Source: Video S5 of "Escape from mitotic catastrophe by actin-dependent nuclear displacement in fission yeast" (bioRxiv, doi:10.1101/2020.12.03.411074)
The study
The authors use fission yeast (Schizosaccharomyces pombe) mutants that arrest in mitosis to ask how the nucleus is positioned in the cell during mitosis, and which parts of the cytoskeleton matter. They film living cells and perturb actin, myosin and ring formation with drugs or mutations.

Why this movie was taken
It is the drug-treatment test in cut7-22, a temperature-sensitive kinesin-5 mutant that forms monopolar spindles and arrests in mitosis at 36°C. Cells were grown at 27°C and shifted to 36°C for 2 h; then latrunculin A (50 µM), which depolymerises F-actin, was added and imaging started (time 0). Magenta: mCherry-Atb2 (microtubules) and Cut11-mRFP (nuclear envelope, also spindle pole body), both in the same colour. Green: LifeAct-GFP (F-actin). Single panel, one cell with its long axis horizontal. The printed clock runs from 0 to 44 min; the frame interval is not stated and there is no scale bar in the frames shown.

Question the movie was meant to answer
Where does the nucleus lie along the cell's long axis over time when a mitotically arrested cell is treated with an F-actin-depolymerising drug?

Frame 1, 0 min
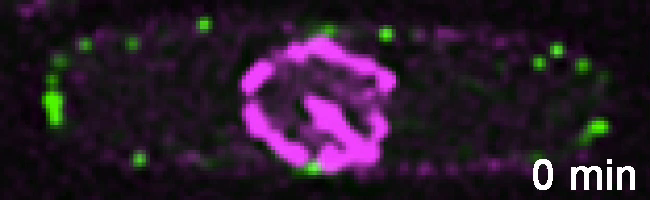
This fission yeast cell is arrested in mitosis with its nucleus still close to the cell middle. In other work, interphase microtubules push against the cell ends and centre the nucleus (reviewed in PMC8015250); at mitotic entry they disassemble, and tubulin goes into a spindle inside the intact nuclear envelope, because mitosis here is closed. Kinesin-5 Cut7 normally slides antiparallel microtubules apart to separate the spindle poles. With cut7-22 inactivated at 36°C, the poles stay together, which fits the single thick mCherry-Atb2 bundle projecting into the nucleus from one side of the Cut11-marked envelope. Its base is probably the unseparated spindle pole bodies, though the shared colour channel cannot separate Cut11 from tubulin there. No cytoplasmic microtubules are evident, so something else may be holding the nucleus.

F-actin is the candidate being tested: endocytic patches, cables and the contractile ring. LifeAct still marks cortical patches, concentrated at both cell tips, plus two spots on opposite sides of the cortex beside the nucleus. These could be a ring cut in cross-section or simply medial patches. Very faint strands in the cytoplasm on both sides of the nucleus are probably actin cables. Latrunculin A, which sequesters actin monomers, has only just been added, so this is effectively the starting state. If F-actin holds the nucleus in place, the nucleus should now drift; if F-actin pushes or pulls it off-centre during arrest, it should stay.

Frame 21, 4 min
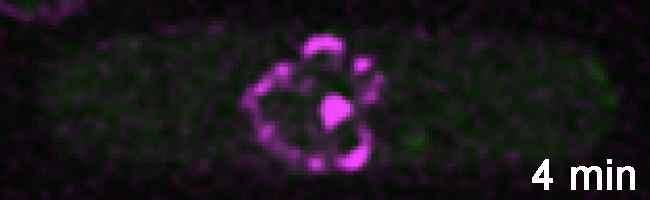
The drug has now taken effect: the cell has lost almost all its visible F-actin within about 4 min, while its nucleus has stayed near the middle. At 1 min LifeAct still showed tip patches and a faint cable running up to one side of the nucleus, and at 2 min another thin cable lay on the other side, so cables outlasted the first minutes of treatment. By 3 min the cables were no longer clear and the patches were thinning out; now mostly diffuse cytoplasmic signal remains. Endocytic patches normally turn over in tens of seconds, so once latrunculin sequesters monomers, old patches disassemble without replacement. The diffuse LifeAct rises by roughly half over these minutes, which suggests released probe and argues against bleaching alone. The medial spots vanished too, so no ring is evident.

The monopolar spindle keeps reorganising: at 2 min two arms diverged from a bright inner focus, which has since become compact. That focus may be the unseparated poles, lying on the nuclear face above or below this plane, rather than at the bundle's peripheral base as I suggested. Arms may have shortened or tilted out of focus. Losing F-actin has caused no immediate nuclear displacement.

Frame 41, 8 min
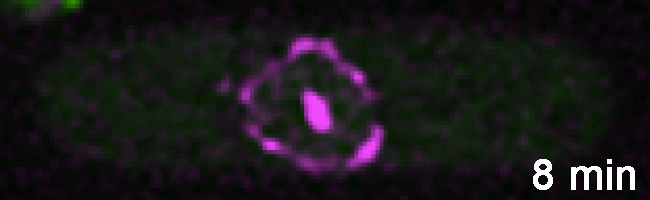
The nucleus stays near the cell middle, with no net shift along the long axis over these four minutes without visible F-actin. The last faint LifeAct traces, at one tip and beside the nucleus, are gone by 5 min, and no patches, cables or ring return. A neighbouring cell at the field edge shows a bright LifeAct spot, so the probe can still report structures.

Inside the nucleus, the spindle remains active: its compact focus becomes an oblique bar by 6 min, a longer curved bundle at 7 min, then a shorter one tilted the other way. Microtubules probably grow, shrink and pivot, though tilting through the focal plane could contribute. This movement does not carry the nucleus along.

The Cut11-marked envelope draws out a pointed corner toward one cell end at 5–6 min. At 7–8 min the rim there has pulled back but a faint spot stays outside it, perhaps the tip of a thin membrane protrusion whose link is too faint to see. The envelope otherwise remains largely closed. Its persistent bright patch could be a Cut11 cluster or a pole, so the place of the poles stays open.

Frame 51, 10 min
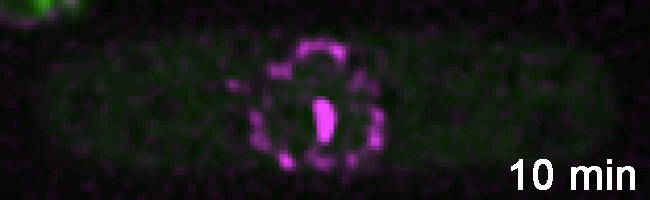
The nucleus still holds its place near the cell middle, about 10 min after drug addition and several minutes after visible F-actin was lost. Any shift along the long axis is no larger than the change in the envelope's own outline. LifeAct remains diffuse, so the cell shows no sign of rebuilding patches or a ring.

The monopolar spindle stays a short, compact bundle and turns only slightly, ending nearly across the cell's long axis. At 9 min a faint strand links it to the nearby envelope, perhaps a few microtubules reaching the nuclear periphery, but it is not resolved a minute later.

The envelope's large bright patch is gone by 9 min, which makes a stable pole there less likely, unless it left the focal plane. Cut11 now appears as separate spots around the rim. Since Cut11 also belongs to nuclear pore complexes, these are probably pore clusters; the gaps could reflect a focus change and do not establish envelope rupture.

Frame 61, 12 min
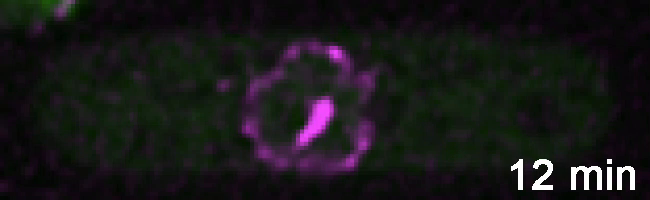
The nucleus remains near the cell middle 12 min into latrunculin treatment, with LifeAct still diffuse. Its edge facing one cell end draws in slightly between 11 and 12 min while the opposite edge barely moves, so this looks like a change in nuclear shape or focal plane rather than travel along the cell.

The monopolar spindle remodels again: its compact bundle gains a short, bent tail at 11 min and by 12 min is a longer, oblique bar, thick at one end and tapered at the other. This asymmetry would fit microtubules fanning from unseparated poles at the thick end, with only a few reaching the thin tip, but the shared label cannot confirm which end holds the poles. Tilting into the focal plane could also lengthen it.

The Cut11 rim is more continuous at 11 and 12 min, supporting a focal origin for the earlier gaps and a largely intact envelope. Its lobed outline probably reflects slack membrane, as the spindle is not visibly pushing out the lobes.

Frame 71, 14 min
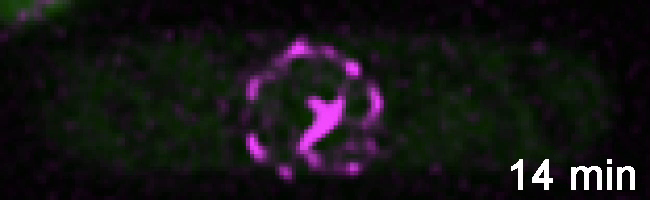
The monopolar spindle splays open while the nucleus stays near the cell middle. At 13 min its bar is shorter and thicker; by 14 min the broad end has split into two arms, one continuing as a faint strand toward the envelope, while the narrow end reaches close to the opposite side of the rim. Microtubule bundles probably diverged or regrew into view. Because fission yeast poles sit in the envelope, this Y shape fits microtubules fanning from unseparated poles at the narrow end better than my 12 min suggestion of poles at the thick end, though no distinct pole is resolved.

The envelope loses its lobes and rounds up at 13 min, its edge toward one cell end moving slightly outward while the other stays put. Diffuse signal inside and outside the cell steps down in the same minute, so a refocus or altered imaging probably contributes to this change of outline. By 14 min Cut11 is again patchy around the rim, without clear evidence of rupture. LifeAct forms no patch, cable or ring, so no actin structure has returned to hold or move the nucleus. The diffuse signal is now clearly excluded from rounded bodies in the cytoplasm, including near the cell tips. These are probably vacuoles, and they were fewer and fainter in the first minutes of treatment.

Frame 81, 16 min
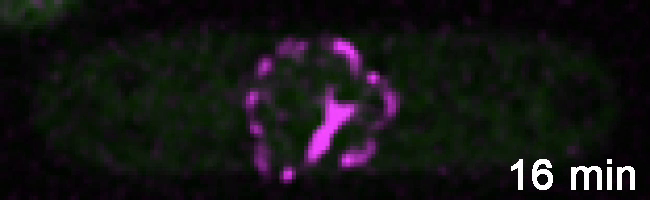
The monopolar spindle keeps its Y shape for a third minute while its arms rearrange. At 15 min the arms spread wide, one thick and one thin; by 16 min the stem is longer and straighter, and the arms are shorter, one of them a faint spike. Throughout, the narrow end stays near the same stretch of envelope. A stable base with changing arms supports unseparated poles at the narrow end, with dynamic microtubule bundles growing, shrinking or swinging from there, although no distinct pole is resolved and tilt could still alter the apparent lengths.

The nucleus remains near the cell middle. Its edge facing one cell end bulges slightly outward by 16 min while the opposite edge stays put, so the envelope again becomes lobed without the whole nucleus clearly travelling. The spindle arms do not visibly reach that bulge, which argues against them pushing it out. Cut11 stays patchy around the rim, and LifeAct stays diffuse, so this reshaping occurs without any visible F-actin structure.

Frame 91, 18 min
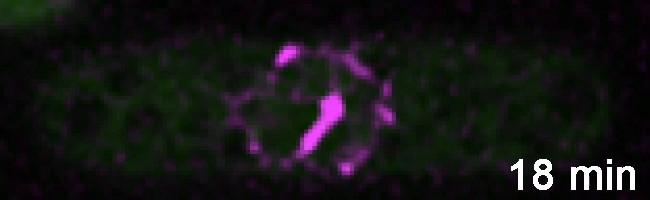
The monopolar spindle folds its arms back into one bundle while the nucleus stays near the cell middle. By 17 min the Y has become a club with a hooked inner end, and by 18 min the hook is gone, leaving a straight, slightly thinner bar. The arms probably shortened or were zipped together by crosslinkers, unless they tilted out of focus. At 17 min the narrow end runs smoothly into the envelope rim, which supports poles anchored there. A thin microtubule bundle curving along the membrane would look the same in this shared channel.

The envelope keeps reshaping. Short folds appear along the side facing one cell end at 17 min, and a faint point juts toward the other end by 18 min. The spindle does not visibly reach that point, so slack membrane remains the likelier explanation. Cut11 is nearly continuous at 17 min, then dim and patchy again, which fits focus changes better than rupture. LifeAct stays diffuse.

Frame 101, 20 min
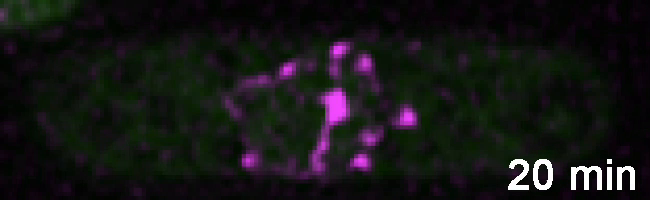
The monopolar spindle concentrates its tubulin at its inner end while the nucleus stays near the cell middle. By 19 min the bar has become a wedge on a thinner stem, and by 20 min a compact body with a thin, bent tail reaching the envelope. Microtubules in the stem probably shortened or tilted away. The thin tail weakens my case for poles at the narrow end: microtubules are usually densest near their poles, which could lie at the bright body, on a nuclear face above or below this plane.

The envelope extends a thin projection toward one cell end at 19 min, tipped by a bright spot that remains at 20 min after the link fades. This could be a membrane tether carrying clustered Cut11, or a microtubule; no continuous spindle bundle reaches it. The opposite side smooths at 19 min, then becomes angular again, without net nuclear travel. LifeAct remains diffuse, so these deformations occur without visible F-actin.

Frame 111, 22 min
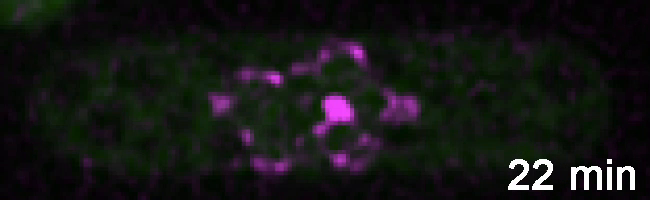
The monopolar spindle draws down to a compact focus while the nucleus stays near the cell middle. Its thin tail, which reached the envelope at 20 min, is a short stub by 21 min and little more than a small spot beside the rounded body by 22 min. The tail's microtubules probably depolymerised, or the bundle tilted until seen nearly end-on. Because the bright body persists in almost the same place while its tail disappears, my 15–16 min reading of a stable pole at the narrow end looks weaker. Poles at the body, on a nuclear face above or below this plane, now fit better.

The isolated spot toward one cell end elongates at 21 min, then becomes a broader, dimmer patch joined to the envelope, favouring a Cut11-bearing membrane protrusion over a microtubule tip. A smaller patch marks the opposite corner by 22 min. The nucleus therefore changes outline at both ends without net travel, and LifeAct stays diffuse.

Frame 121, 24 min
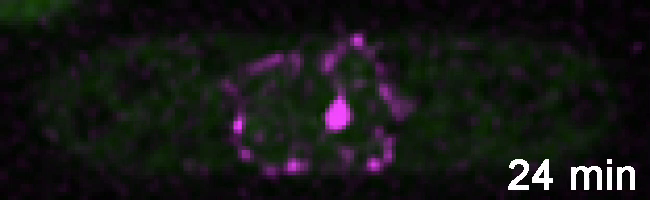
The monopolar spindle stays compact while the nuclear envelope folds around it, and the nucleus remains near the cell middle. At 23 min the tubulin-rich body becomes a wedge. A thin strand runs from it obliquely to the rim, and a small rounded lobe lies beside it. The rim is missing between the strand's outer end and the lobe, so the strand is probably infolded envelope reaching the spindle, though a thin microtubule bundle would share its colour. If so, the 22 min stub may have been membrane rather than a depolymerising tail. Poles embedded in that fold would fit their proposed place at the bright body.

By 24 min the strand is gone, through unfolding or a focus change, and the body is a teardrop with a faint point toward the opposite side. The protrusion toward one cell end has shrunk to a dim patch still joined to the rim, while the small patch at the opposite corner has gone and that edge is rounder. Cut11 is again patchy and LifeAct shows no patches, cables or ring, so the envelope still reshapes without visible F-actin or clear nuclear travel.

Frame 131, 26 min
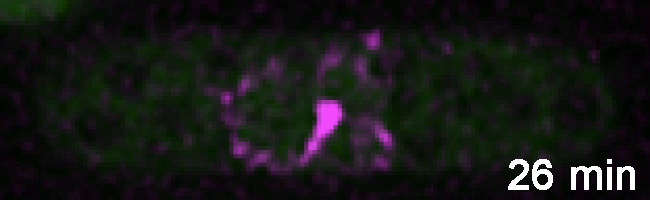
The monopolar spindle sends out a tapered arm again while the nucleus stays near the cell middle. The teardrop's faint point is gone by 25 min and a short stub appears on the opposite side. By 26 min this has become a bright tail slanting to the envelope. Its brightness, continuous with the body, favours a microtubule bundle that grew, or tilted into focus, over folded membrane alone.

At 25 min the Cut11-marked envelope dips in beneath the spindle body and encloses a small lobe beside it, so the body sits where the nuclear lobes meet. This supports infolding near the spindle and would fit poles embedded there, although poles are not resolved. By 26 min the fold is no longer clear and the rim is patchy, probably from focus.

The protrusion toward one cell end is lost by 25 min, and a patch at the opposite side comes and goes. The envelope thus keeps deforming without net nuclear travel, with LifeAct still diffuse.

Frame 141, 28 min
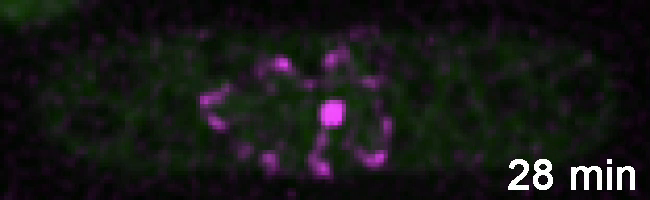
The monopolar spindle pulls back to a compact focus while the nucleus stays near the cell middle. Its bright tail is gone by 27 min, leaving a short bar tilted the other way, and by 28 min a round dot. Microtubules can depolymerise this fast, but a bundle turning end-on would look the same. The body holds almost the same place as arms come and go, which again favours unseparated poles there.

By 28 min a strand joins the dot to the rim. It is as dim as the Cut11-marked envelope, unlike the 26 min tail, so it is probably infolded membrane. With a notch in the rim on the opposite side, it leaves the spindle where two nuclear lobes meet, as at 25 min.

The envelope also draws out a blunt point by 28 min, this time toward the cell end opposite the 19–22 min protrusion, while the nuclear edge on that earlier side barely moves. The nucleus lengthens without clearly travelling, and no spindle bundle reaches the point. LifeAct stays diffuse, so no visible F-actin accompanies this deformation.

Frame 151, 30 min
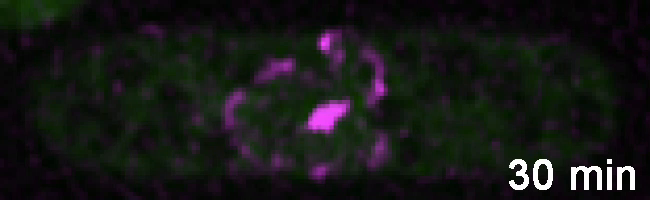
The nucleus takes back the point it had drawn out toward one cell end, and it stays near the cell middle. By 29 min only a dim patch lies beside a rounder rim, and by 30 min that edge is smooth and further in, while the opposite edge barely moves. The 28 min lengthening was therefore a reversible change in shape or focal plane, as expected of slack envelope, and not the start of nuclear travel.

The monopolar spindle remains a compact dot through 29 min, then becomes a short oblique bar by 30 min, centred in nearly the same place. Its microtubules probably regrew, or an end-on bundle tilted into the plane. The strand joining the dot to the rim is gone by 29 min, but a Cut11-like spot persists at its outer end, which fits a fold that opened or left focus.

At 30 min the bar points toward a gap where the rim curves inward. A rounded body that excludes LifeAct sits in that indentation, probably a vacuole pressing on the slack envelope, so spindle pulling is not needed to explain it. Similar bodies now crowd the cytoplasm, and LifeAct stays diffuse between them.

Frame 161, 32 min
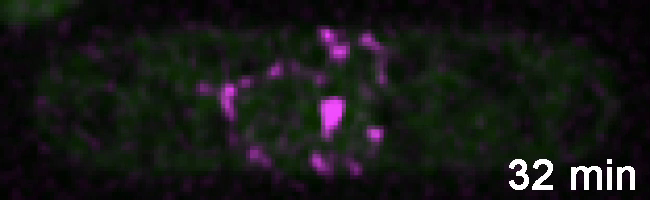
The monopolar spindle pivots and compacts while the nucleus stays near the cell middle. By 31 min its oblique bar has become a wedge pointing across the cell, and by 32 min it is slightly shorter, with its broad end in nearly the same place. Microtubules probably swung or shortened around the unseparated poles, though tilt could contribute. The spindle no longer points to the inward-curving rim it faced at 30 min, so a lasting connection there looks unlikely. At 31 min a larger rounded, LifeAct-free body, probably a vacuole, lies against that same stretch of rim, which favours pressure from outside the nucleus.

The Cut11-marked envelope forms a short strand at 31 min, running from the side of the cell toward the wedge's broad end but stopping short of it. By 32 min this is two spots, with faint rim dipping beside them, probably the cleft between two nuclear lobes. That again places the spindle near a fold, without showing attachment.

A small point also forms toward one cell end, but the nuclear edges barely move, so this is local reshaping and not travel. Cut11 becomes more punctate, probably from pore clustering or focus, and LifeAct stays diffuse.

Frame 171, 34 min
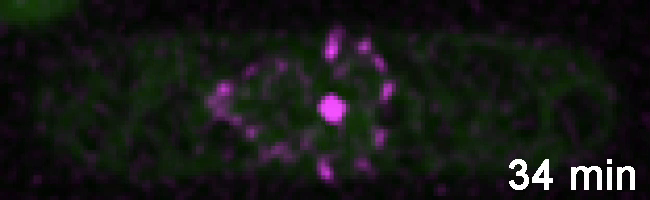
The monopolar spindle rounds up into a compact dot, with the nucleus still near the cell middle. By 33 min its wedge has turned, with one corner slanting toward the side of the cell, and by 34 min the corner is gone while the body stays in almost the same place. The protruding microtubules probably shortened, or the bundle turned end-on, as at 28 min.

At 33 min the two spots at the side of the cell are replaced by one bright spot, and a faint strand runs from it to the spindle's corner. The strand is as dim as the Cut11 rim, so it is probably infolded envelope, now reaching the spindle where the 31 min strand stopped short, though a few microtubules could look alike. It is unresolved by 34 min, so any attachment remains unproven.

The envelope tapers to a blunt point toward one cell end, and its opposite edge bows slightly outward. The nucleus thus lengthens a little both ways without net travel, and LifeAct shows no returning patches or ring.

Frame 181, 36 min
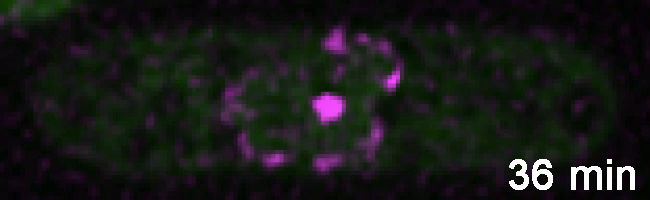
The nucleus again withdraws its drawn-out point and stays near the cell middle. By 35 min the tapered end has rounded up and moved inward. By 36 min a small lobe bulges toward the opposite cell end, while the rim beside it curves inward. The spindle body does not follow either edge, so this is envelope reshaping or a focus change, not nuclear travel. A rounded body lies just outside the inward curve at 35 and 36 min. It excludes LifeAct like the many other round bodies now filling the cytoplasm, so it is probably a vacuole indenting slack membrane, although no vacuole marker confirms this.

The monopolar spindle stays compact, becoming slightly angular at 35 min and broader by 36 min, so its microtubules have not rebuilt a long arm. At 35 min a small spot lies between it and the bright patch at the side of the cell, whose inner edge extends toward it. This fits a patchy fold along the line of the 33 min strand, but gaps remain and attachment is still unproven. LifeAct remains diffuse, with no visible ring or cables.

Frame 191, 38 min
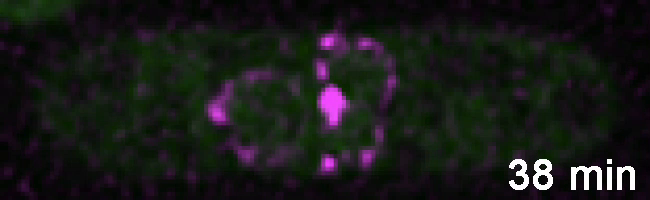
The nuclear envelope folds into lobes that meet at the monopolar spindle, while the nucleus stays near the cell middle. At 37 min a dim arc runs from the spindle body to the inward-curving rim seen at 36 min, and another strand runs to the side of the cell, together enclosing a small lobe. Both match the Cut11 rim in brightness, so they are probably infolded membrane. This is the strongest support yet for poles embedded where folds converge, though a few microtubules would share the colour.

By 38 min the arc and the inward curve are gone, so that fold opened or left focus. Cut11-like spots now line up with the spindle across the cell, marking a cleft between two larger lobes. With LifeAct still diffuse, a constricting actin ring is an unlikely cause.

The spindle gains a short stub along that cleft, probably regrown microtubules or overlapping membrane. One lobe draws out a bright-tipped point toward a cell end while the opposite edge barely moves, so the nucleus lengthens without clearly travelling.

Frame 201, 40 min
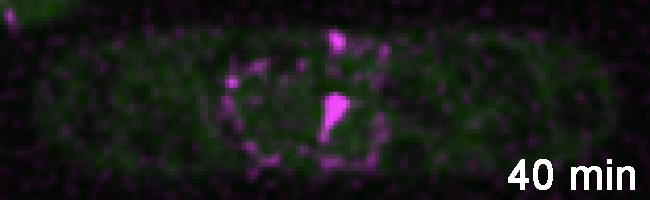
The nuclear envelope folds further around the monopolar spindle and then partly opens, while the nucleus stays near the cell middle. At 39 min the lobe facing one cell end is itself divided: its rim curves inward, and a dim strand runs from that notch to the spindle body. With the Cut11-like spots still lined up across the cell, the spindle sits where three lobes meet, adding support for poles held where folds converge. By 40 min the strand is gone and only a gap remains in that rim, so the fold opened or left focus.

The spindle's stub lengthens at 39 min into a tail whose faint end nearly reaches the bright spot at the side of the cell. By 40 min the body and tail form one tapered wedge, favouring regrown microtubules over the overlapping membrane I allowed at 38 min.

The opposite lobe withdraws its bright-tipped point by 39 min, undoing the lengthening without net nuclear travel. LifeAct stays diffuse.

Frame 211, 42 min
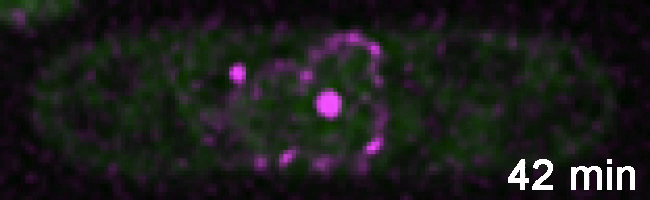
The monopolar spindle exchanges one arm for another, then pulls back to a round dot, while the nucleus stays near the cell middle. By 41 min the 40 min tail is only a stub and a short spike points toward the nuclear edge facing one cell end; both are gone by 42 min. With the body almost unmoved, microtubules probably shortened and regrew from unseparated poles there, although swinging or turning end-on could look the same.

The slack envelope becomes more clearly lobed. At 41 min its side rim dips between two lobes, and a small third lobe lies beneath the spike; by 42 min the dip remains, tipped by a Cut11-like spot that stops short of the spindle. Folding near the spindle persists, but attachment is unproven.

The lobe toward the other cell end again draws out a bright-tipped point at 41 min, as at 38 min, with no spindle bundle reaching it. By 42 min the point is gone and that lobe's rim has faded, leaving a bright spot near its edge, perhaps clustered Cut11 or a protrusion tip. The opposite edge barely moves, so there is no clear nuclear travel, and LifeAct stays diffuse.

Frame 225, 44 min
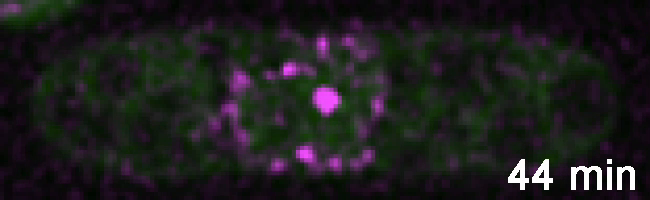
The nucleus ends the movie near the cell middle, 44 min after latrunculin was added, without clear net travel along the long axis. Its midpoint lies within about 3% of a cell length of where it began. Its lobe toward one cell end reappears by 43 min as a rim of Cut11-like spots joined by a strand, and by 44 min is rounded. The bright spot seen at 42 min is therefore probably clustered Cut11 on a rim that had left focus, not a detached protrusion tip. The opposite nuclear edge barely moves.

The monopolar spindle stays a compact dot, slightly angular by 44 min, with no clear arm. At 43 min the other lobe's rim curves inward toward it but stops short, and by 44 min spots remain on both sides of the spindle, so folding nearby persists without proven attachment.

LifeAct shows no patches, cables or ring, only diffuse signal between large rounded bodies, probably vacuoles, that crowd the cytoplasm at both ends of the cell. The steady nucleus shows that position can persist without visible F-actin, and would fit a need for F-actin in moving it. This one treated cell alone cannot establish that.

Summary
This fission yeast cell is held in closed mitosis: without functional kinesin-5 Cut7, its spindle poles probably stay unseparated, and the spindle is monopolar. In other work, interphase microtubules centre the nucleus (PMC8015250), but none are evident in the cytoplasm here, so F-actin is a candidate for holding or moving it. At 0–2 min LifeAct marked tip patches, medial spots and faint cables on both sides of the nucleus. Latrunculin removed nearly all of these by 4 min and the last traces by 5 min, and none returned. The nucleus stayed near the cell middle through 44 min.

Other activity continued. The spindle's bundles grew, splayed into a Y (14–16 min), folded back (18 min), shrank to a compact focus (22 min) and later sent out brief arms (26 and 40 min), though tilt may explain some of this. The Cut11-marked envelope repeatedly folded and reversibly drew out points (28, 34, 38 and 41 min), without clear rupture. Rounded bodies that exclude LifeAct, probably vacuoles, came to crowd the cytoplasm, and some seem to indent the nucleus (30–31 and 35–36 min).

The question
In this cell the nucleus lies near the middle from 0 to 44 min. The 0, 14, 24, 34 and 44 min frames show this. Its midpoint starts about 1% of a cell length from the cell centre and ends about 3% from it on the same side. The small change comes mainly from one nuclear edge, which moves out and back with envelope shape (34 min is the clearest case) and ends slightly further out. The opposite edge and the spindle body show no sustained shift.

For where the nucleus lies in a treated, arrested cell, the answer is clear, but for one cell only. Visible F-actin is not needed to keep it central over this period. For what F-actin does, the answer is partial. In the companion untreated cut7-22 cell (Video S2), both nuclear edges shift toward the same cell end over 44 min, and the midpoint moves about 11% of a cell length while medial LifeAct spots grow into a ring that closes in. That contrast fits F-actin being needed to displace the nucleus. But the supplement reports displacement in only 30 of 57 untreated cells, so one still nucleus could occur by chance. Latrunculin also activates the stress kinase Sty1 (PMC5106388), so an effect other than actin loss is possible.

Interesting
1. Envelope folds often lie near the spindle focus and sometimes seem to reach it (25, 37 and 39 min). Poles embedded in infolded membrane could organise the lobes, or slack membrane may fold there by chance. In arrested cells without microtubules, latrunculin stops envelope ruffling (PMC2953530), yet this envelope keeps deforming. Spindle microtubules, still present here, may do some of the work, or vacuoles may press on it. I am moderately sure of the folds and unsure of attachment. Separately coloured tubulin, Sad1 (a pole marker) and Cut11, imaged in fast z-stacks, with and without a microtubule drug, would test it.

2. The spindle changes from a long bundle to mostly a compact dot after about 22 min. Its microtubules may shorten during prolonged arrest or actin loss, or the bundle may turn end-on. I am fairly sure of the trend, but not the cause. Three-dimensional spindle length with solvent and drug, at matched arrest times, would separate these.

3. LifeAct-free round bodies rise from about 6% of the cytoplasmic area at 4–5 min to 25–30% after 30 min. Vacuoles may swell or fuse when actin is lost or under heat and drug stress. Part of the rise, at 13 min, coincides with an imaging change. I am fairly sure they enlarge, but not of the cause. A vacuole dye with solvent and drug would test it.

4. The Cut11 rim goes from nearly continuous to punctate. Nuclear pores may cluster, but the rim also dims, so bleaching or focus could do the same, and my confidence is low. A second nucleoporin and reduced light exposure would test this.

